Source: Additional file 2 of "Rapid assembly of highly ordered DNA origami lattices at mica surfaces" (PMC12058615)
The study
The authors use high-speed atomic force microscopy (HS-AFM) in liquid to film DNA origami triangles (Rothemund design, folded from M13mp18 scaffold) on a mica surface, and test how the concentration of triangles in solution affects surface coverage and arrangement. No cells are involved.

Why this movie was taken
It is one of a concentration series; the label in the frames reads 4 nM. Triangles in 1 × TAE with 10 mM CaCl2 and 75 mM NaCl were injected by hand into a buffer-filled liquid cell; 0 s is about 10 s after injection. Single panel, 1 × 1 µm, no fluorescent label; the false colour is the AFM signal, presumably height (brighter is higher). Recorded at 1 frame per second for about the first 10 min (200 × 200 pixels), then 0.5 frames per second (400 × 400 pixels). The printed clock runs from 0 to 1174 s. Scale bar 200 nm. The tip scans the surface continuously.

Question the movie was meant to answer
How do the number and arrangement of triangles on the mica change, if at all, over time at this concentration?

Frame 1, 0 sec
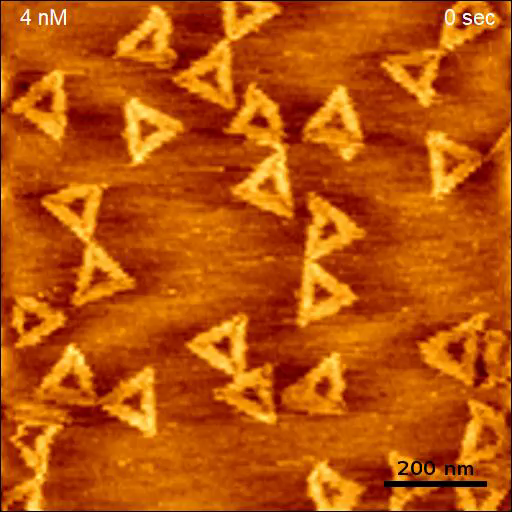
Each triangle is one M13mp18 scaffold strand folded by short staple strands into three trapezoidal arms, about 120 nm along each outer edge, around an open centre. DNA and mica are both negatively charged, so adsorption depends on cations: Ca²⁺ bridges the phosphates to the surface, while Na⁺ competes for the same sites and weakens the hold. In other work, this balance lets origami slide on mica, and at higher Na⁺ detach, instead of sticking where they land; crowding alone can then order triangles that have no blunt-end stacking [PMC9853508]. The movie tests whether 4 nM supplies enough triangles to fill the surface, and how they arrange as they do.

About 10 s after injection, adsorption is already well under way but far from saturation: some 25–30 triangles, counting those cut by the borders, lie flat with wide bare mica between them. Their positions form no lattice, yet their orientations are not random: most clearly resolved triangles have one edge across the fast-scan direction and point one of two opposite ways. The scanning tip, or less likely the mica crystal, may be turning them. Several meet corner to corner, perhaps through stacking or chance contact, which one frame cannot separate. Most arms and central holes are resolved, so these triangles are held firmly enough to stay nearly still during a one-second scan. Whether they move between scans remains to be seen.

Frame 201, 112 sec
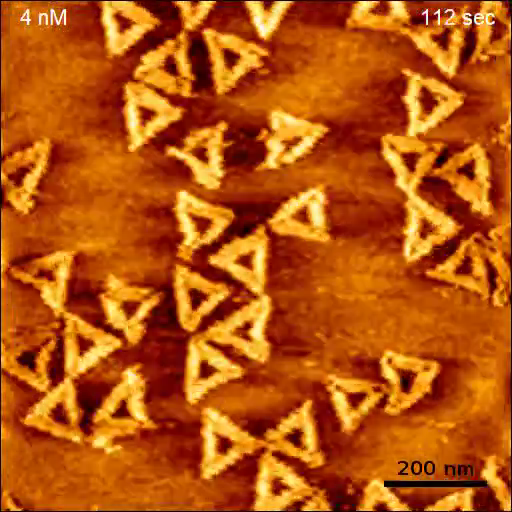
The triangles answer the question of mobility: they stay bound, but loosely, sliding and rotating between scans while a few more arrive from solution. The count rises modestly, from just under 30 to about 35–38, and most positions have changed. Drift of the scan area would shift every triangle together, yet here neighbours change relative to one another. Ragged or distorted outlines suggest that some move within a single scan.

Contacts form and dissolve. A corner-to-corner chain on the left, present at 55 s, is gone by 74 s, whereas a similar pair on the right seems to last much longer. By 112 s, five triangles in the centre alternate in orientation, edges facing across narrow gaps. This compact cluster is the first hint of packing, but wide bare mica shows crowding cannot yet hold it together.

Probably Na⁺ keeps the Ca²⁺ bridges weak enough for this motion. The scanning tip may also push triangles along.

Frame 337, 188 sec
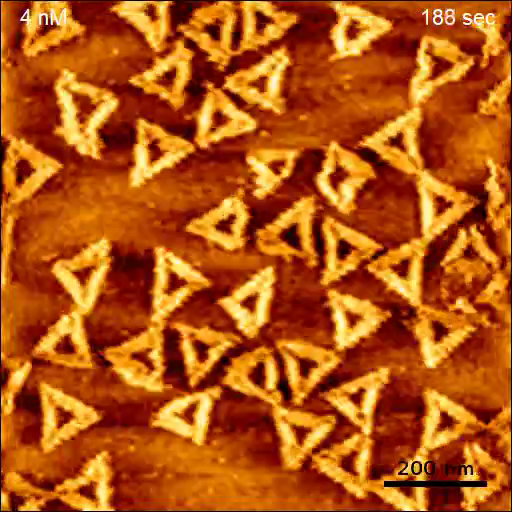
The surface keeps gaining triangles, and they are still too mobile and sparse to lock into a lattice. The count rises from about 35–38 to roughly 45, including those cut by the borders, so adsorption clearly outpaces any loss. Triangles could also slide in from outside the field, but such exchange alone should not raise the count.

The compact central cluster was only transient: it broke up within about 12 s, with its members scattered or turned. Edge-facing pairs have since formed elsewhere, so close neighbours are still being exchanged. The right-hand corner contact appears to persist, although the gaps between views leave its members' identity uncertain. By 174 s it is part of a zigzag of about four triangles, still present at 188 s. Stacking of any exposed helix ends at the vertices could stabilise such a chain, but nothing here reports it, and similar triangles order on mica without blunt-end stacking [PMC9853508]. Edges facing across a gap probably feel mainly electrostatic repulsion.

Smeared shapes near the right border suggest movement during a scan. Large bare patches are shrinking, so each triangle now has less room to wander.

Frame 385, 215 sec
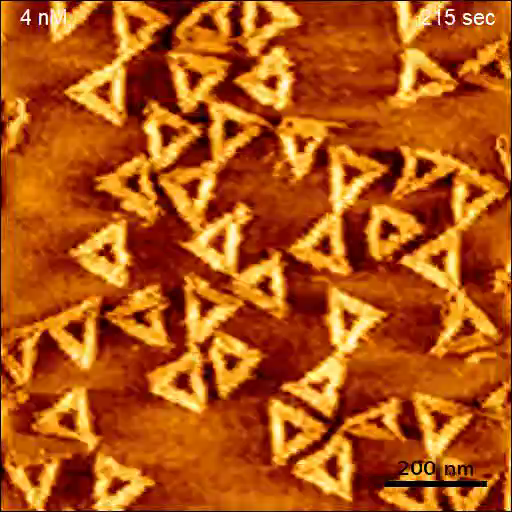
Over these 27 s the triangles mostly rearrange rather than accumulate: the count stays at about 45, within counting error, so arrivals and losses are either few or nearly balanced. Bare mica still opens and closes as neighbours wander.

Corner contacts outlast most other arrangements. A central pair joins by about 196 s and is still joined at 215 s, while the right-hand zigzag largely persists although its upper joint rearranges. In the upper left, two triangles meet tip to tip by about 198 s. They seem to stay corner to corner as the lower one turns, at about 208 s, from pointing toward its partner to pointing sideways, and by 213 s the pair has edges nearly in line, though a swapped member cannot be excluded. Such a contact would limit separation but permit rotation, whether through a few stacked helix ends, loose staple ends or simple contact between slow-moving neighbours. That flexibility may explain why chains bend and rebuild without setting an ordered lattice.

Near them, a triangle appears fragmented at 201 s, whole at 206 s and ragged again at 210 s. If it is the same one, it is weakly held and moving under the scan, not breaking.

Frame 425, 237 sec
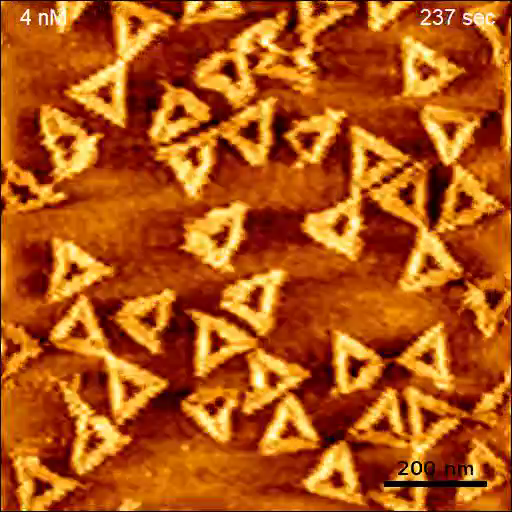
The surface is still exchanging neighbours rather than filling: the count stays near 45, within counting error, and large bare areas of mica remain.

Corner contact now looks like the main brake on motion. The upper-left pair holds almost the same place and angle throughout, with crisp outlines, while single triangles nearby wander and turn ragged. A central pair does the same until about 233 s. In both, the edges run nearly straight through the shared corner. That need not mean the joint itself favours one angle: most triangles in the field, joined or not, already lie with one edge across the fast-scan direction, and two of them pointing opposite ways line up whenever corners meet. Stacked helix ends, firmer local adsorption or the scanning tip could each help hold the pairs.

The joints still yield. A lower central pair separates by 226 s, and an edge-facing cluster there soon loosens. Between 233 and 237 s a neighbour closes edge to edge against the central pair's upper member, which shifts as its partner distorts, and the right-hand zigzag rearranges into a compact group. Crowding, thermal motion or the tip could each drive this, and local packing remains provisional.

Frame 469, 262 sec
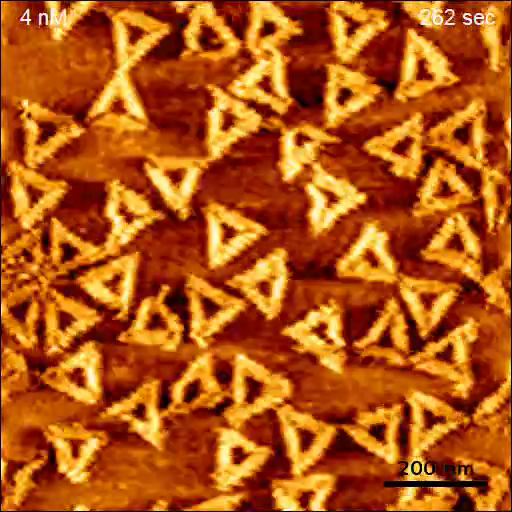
Triangles are accumulating again: the count rises from about 45 to just over 50, and the large bare patches are breaking up into smaller gaps. Much of the gain comes late at the left border, on mica that was mostly bare at 258 s: a tangle is there by 260 s, and at 262 s five or so of its triangles point their corners toward a common centre. Neighbours barely move in those two seconds, so the scan area did not jump. The triangles may have slid in from outside the field, or landed as an already joined group; the frames cannot tell. This rosette-like cluster is new here, but its outlines are ragged and it has not proved stable.

The upper-left pair is a hinge rather than a rigid joint. Its lower member swings round the shared corner by about 252 s, returns by 255–258 s and swings again by 262 s without letting go. On the right, the edge-facing contact in the compact group opens by about 250 s, while a corner joint below it lasts longer. Near the scale bar, however, an edge-facing pair holds until 258 s, so corners are not the only durable contacts.

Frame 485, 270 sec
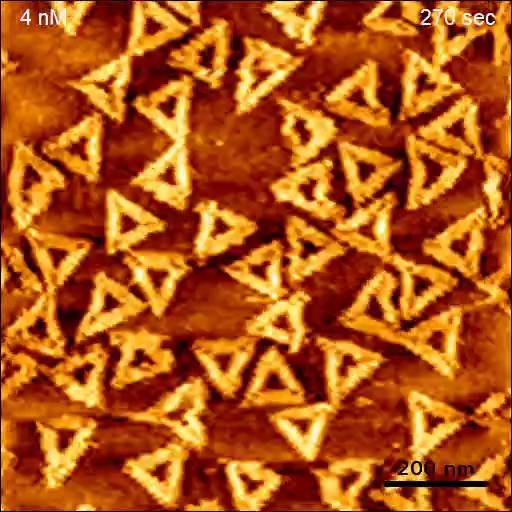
The triangles keep assembling small ordered motifs and losing them, while the count holds at about 50. The left-border rosette survives to 263 s but is distorted by 265 s and has dispersed by 267 s. A looser group of converging corners on the upper right, clearest near 267 s, also rearranges.

Two triangles in the lower centre close edge to edge into a diamond by 263 s and keep it until 268 s, then slide and turn apart by 270 s. Such contact must overcome repulsion between parallel DNA arms, so Ca²⁺ bridging or pressure from neighbours may help; the abrupt release suggests a weak bond.

Corner joints again last longer. The upper-left pair's lower member swings back until its edge runs nearly straight into its partner's, which is also the orientation most triangles share across the field. Beside it, a new pair joined by 263 s shifts tens of nanometres and bends, yet remains connected at 270 s. A corner joint can therefore survive movement of both members over the mica, so firm local adsorption alone is unlikely to explain it.

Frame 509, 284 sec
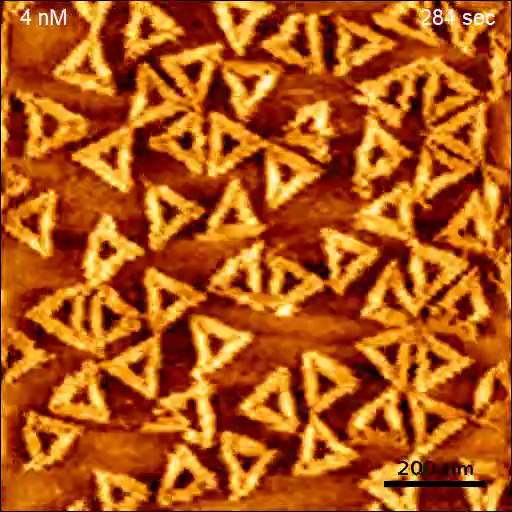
The triangles are starting to share corners across larger groups, so small motifs are linking into patches. The count rises from about 50 to roughly 60, border-cut ones included, and less room to wander probably favours this.

In the upper centre, triangles converge into a rosette by 282 s, then partly open by 284 s as one member turns away. On the lower right, about five corners meet at one point by 284 s, and two of those triangles also belong to a second meeting point below. This is the best hint yet of lattice-like packing: corners converge while edges face across narrow gaps. Arm repulsion, crowding and the orientation that most triangles share could together produce it, without any need for stacking at the corners.

Order is still reversible. A left-side rosette present at 273 s is lost by 277 s, and a central diamond seen at 282 s is gone two seconds later. The upper-left corner pair travels and pivots but stays joined through 280 s, and probably becomes part of the upper-central group. A durable joint could thus seed larger motifs. Whether the lower-right patch lasts remains unknown.

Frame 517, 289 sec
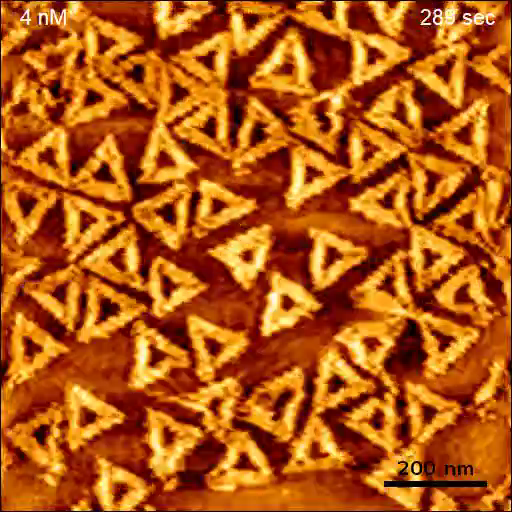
The triangles are crowding enough to hold their neighbours for longer, so small motifs are spreading into a loose network. The count rises from 55–60 to roughly 65, including those cut by the borders. Much of the gain is in the upper left, where tightly packed, ragged triangles appear between 285 and 287 s. They may have slid in or landed together; their tangled outlines suggest overlap or movement during the scan.

The lower-right patch loosens rather than disperses. Its upper meeting point remains, but the pair linking it to the lower one swings apart and leaves a gap. Just above, about four corners converge by 285 s and still do so at 289 s. On the left, a four-triangle rosette forms by 287 s, then loosens as a member turns.

Two edge-facing pairs in the upper centre keep facing across narrow gaps from 285 to 289 s. Neighbour confinement could balance arm repulsion, so edge-facing arrangements need not always be as brief as the earlier diamonds.

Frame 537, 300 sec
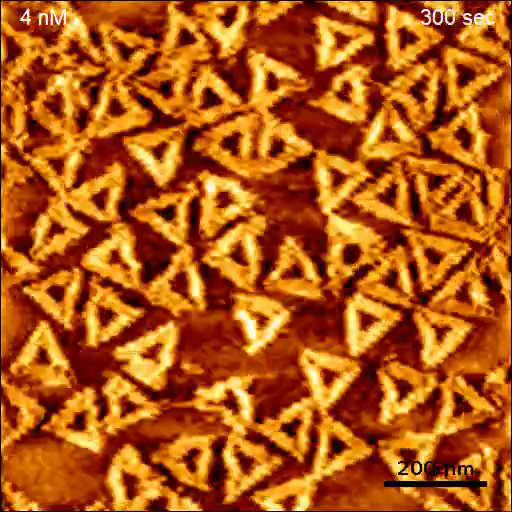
The triangles are rearranging at nearly constant coverage: about 65 remain, counting those cut by the borders, so the last burst of gain has paused. Crowding prolongs some contacts, but the network still turns over.

In the upper centre, one edge-facing pair forms a diamond by 294 s and keeps it until 299 s, then is disrupted by 300 s. The pair just below opens at 295 s, faces again by 299 s and closes into a tight diamond a second later. Neighbours probably push parallel arms together against their repulsion, and small shifts release them. On the right, two triangles that faced across a wide gap at 289 s are now pressed edge to edge within a compact block.

Corner meeting points also turn over. The left-side rosette disperses and the lower-right junction breaks apart, while a three-triangle junction appears in the lower centre by 299 s. Above the lost junction, about five corners converge at 300 s, though possibly with different members.

The tangled upper-left patch stays dense, and several complete outlines now show through it, favouring overlap or motion over damage.

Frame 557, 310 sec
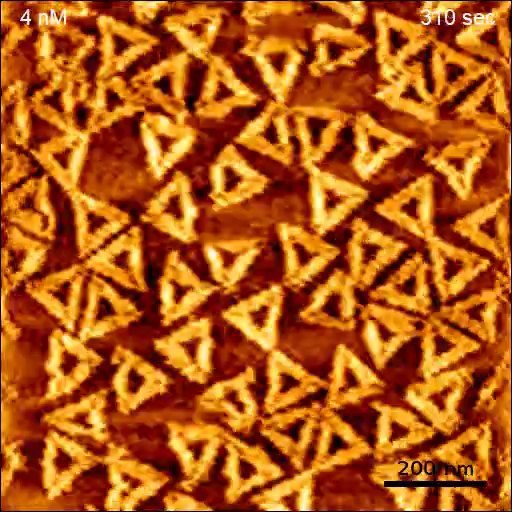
The triangles keep reshuffling at about 65, within counting error, but one motif is now stable enough to look like a nucleus of packing. The five-corner junction on the right seen at 300 s recurs in each view to 310 s, with five triangles around the meeting point in nearly the same arrangement. It shifts only slightly as its neighbours rearrange, although views seconds apart cannot rule out swapped members. Each member contacts the shared corner and is flanked by neighbours, so several weak contacts probably hold it better than any single one.

Elsewhere order is provisional. The compact block above this junction opens, while the upper-central diamond loosens, spreads by 307 s and faces again by 309 s. On the left, four triangles gather corner to corner by 310 s. In the centre, a wandering triangle's corner meets a neighbour's by 307 s and stays joined, their edges nearly straight, as expected when most triangles already share one orientation.

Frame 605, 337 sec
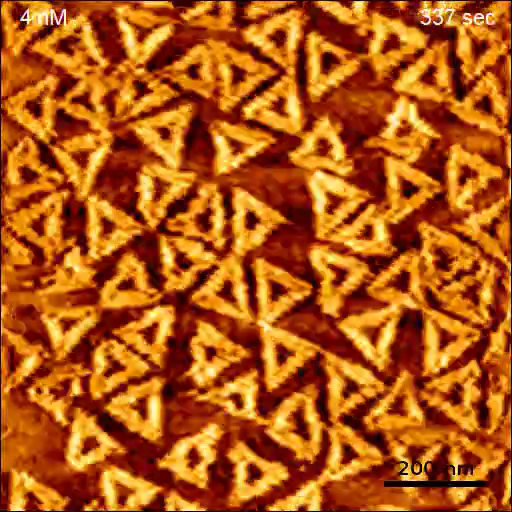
The triangles remain crowded enough to form motifs but mobile enough to lose them: the count is about 65–70, border-cut ones included, barely above the earlier estimate. The right-hand five-corner junction is rearranged by 315 s. Corners gather there again at 329 s, but by 337 s only a looser meeting point remains beside a tangled patch. My suggestion that it was a stable nucleus was therefore premature.

A new rosette of about five triangles assembles in the centre between 334 and 337 s, beside bare mica that stays open. Sliding and turning of triangles already bound nearby probably built it, since landing five at once seems less likely.

In the upper centre, a corner joint recurs from 315 to 329 s while its lower member turns, then is gone by 334 s. An edge-facing pair occupies that area at 334 and 337 s, probably pressed together by neighbours. The upper-left tangle now resolves into several whole triangles, favouring overlap or motion over damage.

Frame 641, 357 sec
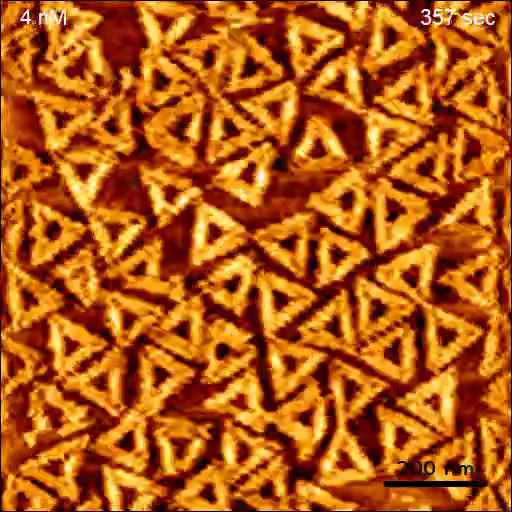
The triangles are now crowded enough for neighbouring motifs to share members. The count rises to roughly 75, border-cut ones included, from about 65–70, so adsorption is still adding more than is lost, although none is seen landing. The remaining bare mica is mostly small pockets, wider near the upper left and above the centre.

The central rosette seen at 337 s loosens and is gone by 347 s, but another forms to its lower left by 351 s. About five corners still meet there at 357 s, even as a ragged neighbour shifts. On the right, tightly edge-facing triangles recur from 341 s onward, and by 357 s they form a patch of alternating orientations divided by narrow, straight gaps. Corners also converge in the upper centre.

Probably each triangle is increasingly caged: electrostatic repulsion keeps arms apart while neighbours block escape, so order need not depend on strong bonds. Mismatched patches and ragged outlines show that packing remains local and mobile.

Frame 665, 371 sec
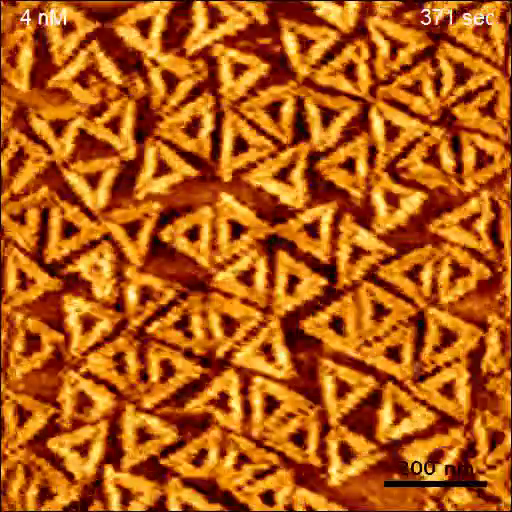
The triangles now gain order mainly by rearranging: the count is about 75–80, border-cut ones included, within error of the last estimate, while more outlines lie edge to edge across narrow gaps. The right-hand alternating patch keeps nearly the same arrangement in each view from 357 to 371 s, even as triangles around it shift. That supports caging by neighbours, although swapped members cannot be excluded.

A second patch grows toward it from the lower centre. Two triangles face each other there by 364 s and still do at 371 s, when a third closes against one side, making a short row of alternating orientations. A fragment-like shape beside the pair at 369 s gives way to this whole triangle, so it was probably moving under the scan. The rosette to the left loosens around 368 s, then its corners converge again.

In the upper right, about five or six corners meet by 371 s. Bare pockets still separate these patches, probably giving triangles room to turn and correct mismatches.

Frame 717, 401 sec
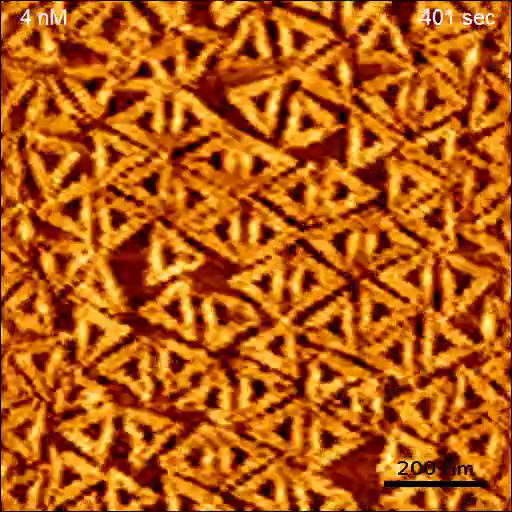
The triangles are joining their separate patches into one more continuous lattice while the surface still fills: the count rises from 75–80 to roughly 95–100, border-cut ones included. By 401 s, central and right-hand rows alternate in orientation, up to six corners meet at shared points, and straight gaps run past several triangles in a row. Most triangles shared an orientation well before this; the aligned gaps show that they now also fall into positional register, beyond the isolated rosettes and diamonds seen earlier.

Order arrives through loosening and closing. Gaps widen around the centre at 386 s, then close by 396 s. An edge-facing central pair recurs in every view, shifting slightly, so caging probably holds it despite arm repulsion, though members could have swapped.

Left of centre, a bare pocket lasts until about 394 s, then narrows, and a triangle sits within it by 401 s, probably one that slid in from its edge. Such vacancies likely give neighbours room to realign. The upper left and left border remain tangled, so the lattice is still partial.

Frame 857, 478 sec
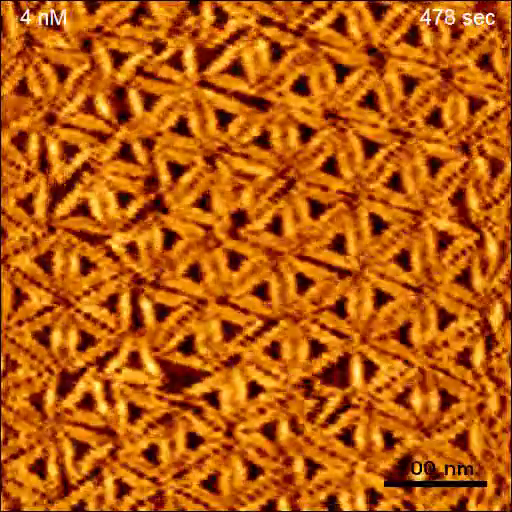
The triangles have joined into a near-continuous lattice, and ordering now consists mostly of filling and annealing defects. The count rises from 95–100 to roughly 105–115, border-cut ones included. At 478 s, alternating orientations repeat across most of the field, with about six corners around shared points and narrow gaps running past many triangles.

The large bare areas shrink quickly, mostly by 413 s; correction is slower. New pockets open toward the right border at 426 s and close again by 440 s, so the lattice still has slack. The upper-left and left-border tangles stay ragged until about 453 s, then largely resolve into whole, aligned triangles, again favouring overlap or motion over damage. A pocket at lower left persists from 440 to 478 s beside bright, initially distorted arms; it now looks smaller than a full triangle, which may be why no triangle fills it.

Probably weak Ca²⁺ bridging leaves triangles free to jostle into register, while arm repulsion and continuing adsorption cage them. Vertex stacking is not needed: in other work, triangles without blunt ends form the same kind of lattice on mica to minimise exposed surface [PMC9853508].

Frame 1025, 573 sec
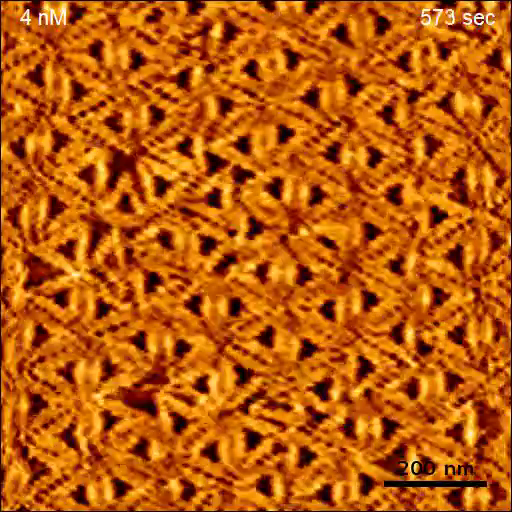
The triangles are now close to saturating the mica, and the lattice mainly tightens and shuffles its defects. The count stays near 110, border-cut ones included, so net gain is small. That is roughly what alternating 120-nm triangles can fit into this area if gaps of about 15 nm separate their edges. Most long, open seams between rows narrow or disappear, although softer contrast at 573 s may exaggerate this.

Vacancies still come and go. The lower-left pocket of 478 s does not simply fill: it shrinks by about 481 s, a gap opens just below by 485 s, and by 491 s another lies nearer the left border beside bright arms, where it lasts beyond 515 s. Gaps in the upper centre and near the scale bar at 495 s shrink or close by 542 s, while small ones appear on the left by 573 s. Neighbours probably slide into each vacancy and so pass the free space along.

Just above the centre, crowded, irregular holes interrupt the pattern at 573 s. Triangles may be overlapping or misoriented there, perhaps because crowding leaves them too little room to turn into register.

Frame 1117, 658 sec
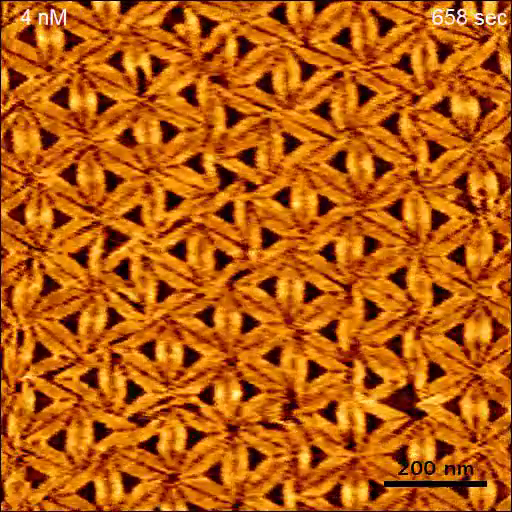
The triangles have settled into a nearly complete lattice at about 110, within counting error, so order now improves by small corrections rather than net filling. At 658 s, six corners meet at most shared points and edges face across narrow, straight gaps. The finer sampling from about 600 s makes outlines crisper, so that sharpness alone is not evidence of tightening.

Defects heal at different speeds. The lower-left pocket closes by 581 s, but the upper-left one lasts past 606 s, narrows by 624 s and is gone by 640 s as neighbouring triangles realign around it. New gaps still open: one right of centre at 606 s closes by 624 s, and another appears near the scale bar at 658 s. Ragged triangles left of centre at 640 s look whole again at 658 s.

Much of the crowded disorder above the centre has resolved, so I overstated how little room those triangles had; a small misfit remains. Weak Ca²⁺ bridging probably still permits these shifts, while neighbours confine them.

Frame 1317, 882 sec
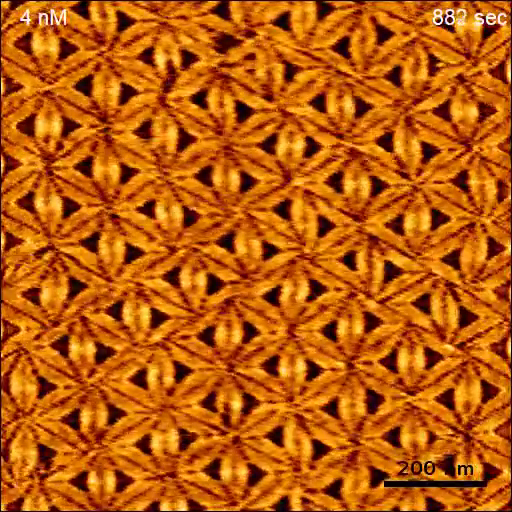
The triangles are annealing into a more regular lattice at nearly constant coverage, about 110 including border-cut ones. Many facing neighbours at 658 s were offset along their shared edge. By 882 s most sit level, so six corners meet cleanly at more points and straight gaps run farther.

The path is not smooth: by 694 s, several triangles just above the centre have turned or slid out of register, exposing bare mica. Most of that gap narrows by 732 s, yet the misfit remains at 768 s and largely resolves by 806 s. My earlier "small corrections" was thus too narrow, since groups can loosen and rebuild together. Thermal motion, tip pressure or a lost triangle could have opened it.

Disorder near the right border from 732 s largely heals by 882 s. A small vacancy near the top, ragged left-border triangles and a few offsets remain. Weak Ca²⁺ bridging probably permits this correction, while crowding and arm repulsion favour even spacing.

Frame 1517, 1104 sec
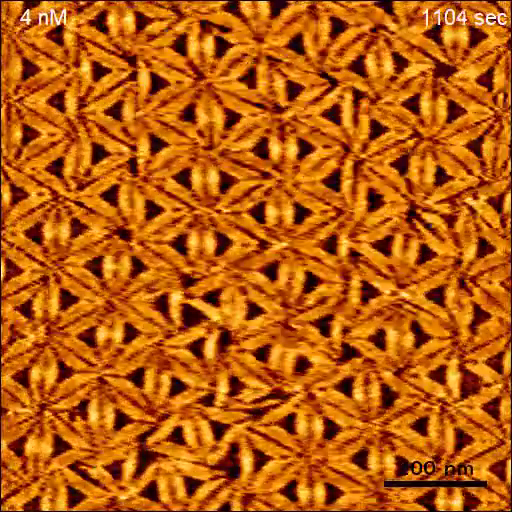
The triangles lose some of their long-range register while staying densely packed: the count remains about 110, within counting error. The lattice is still regular at 920 s, but gaps open near the top by 956 s, a vacancy about the size of one triangle lies below and right of the centre at 974 s, and by 1030 s a disordered band runs from the left border into the centre, with offset edges and irregular holes. It only partly recovers. A second triangle-sized vacancy appears below the centre at 1068 s. By 1104 s that opening has gone, but ragged, misfit triangles surround the area and many facing pairs elsewhere are offset along their edges.

My picture of steady annealing was therefore too one-way. One missing or turned triangle probably uncages its neighbours, so misfit spreads as they slide into the space. Thermal motion, tip pressure, a lost triangle or late arrivals wedging in could each start this; in other work, incorporating incoming triangles is one source of such defects [PMC8252642]. Six-corner motifs survive around the disorder, so the packing yields locally without collapsing. Drift of the scan area prevents following every defect individually.

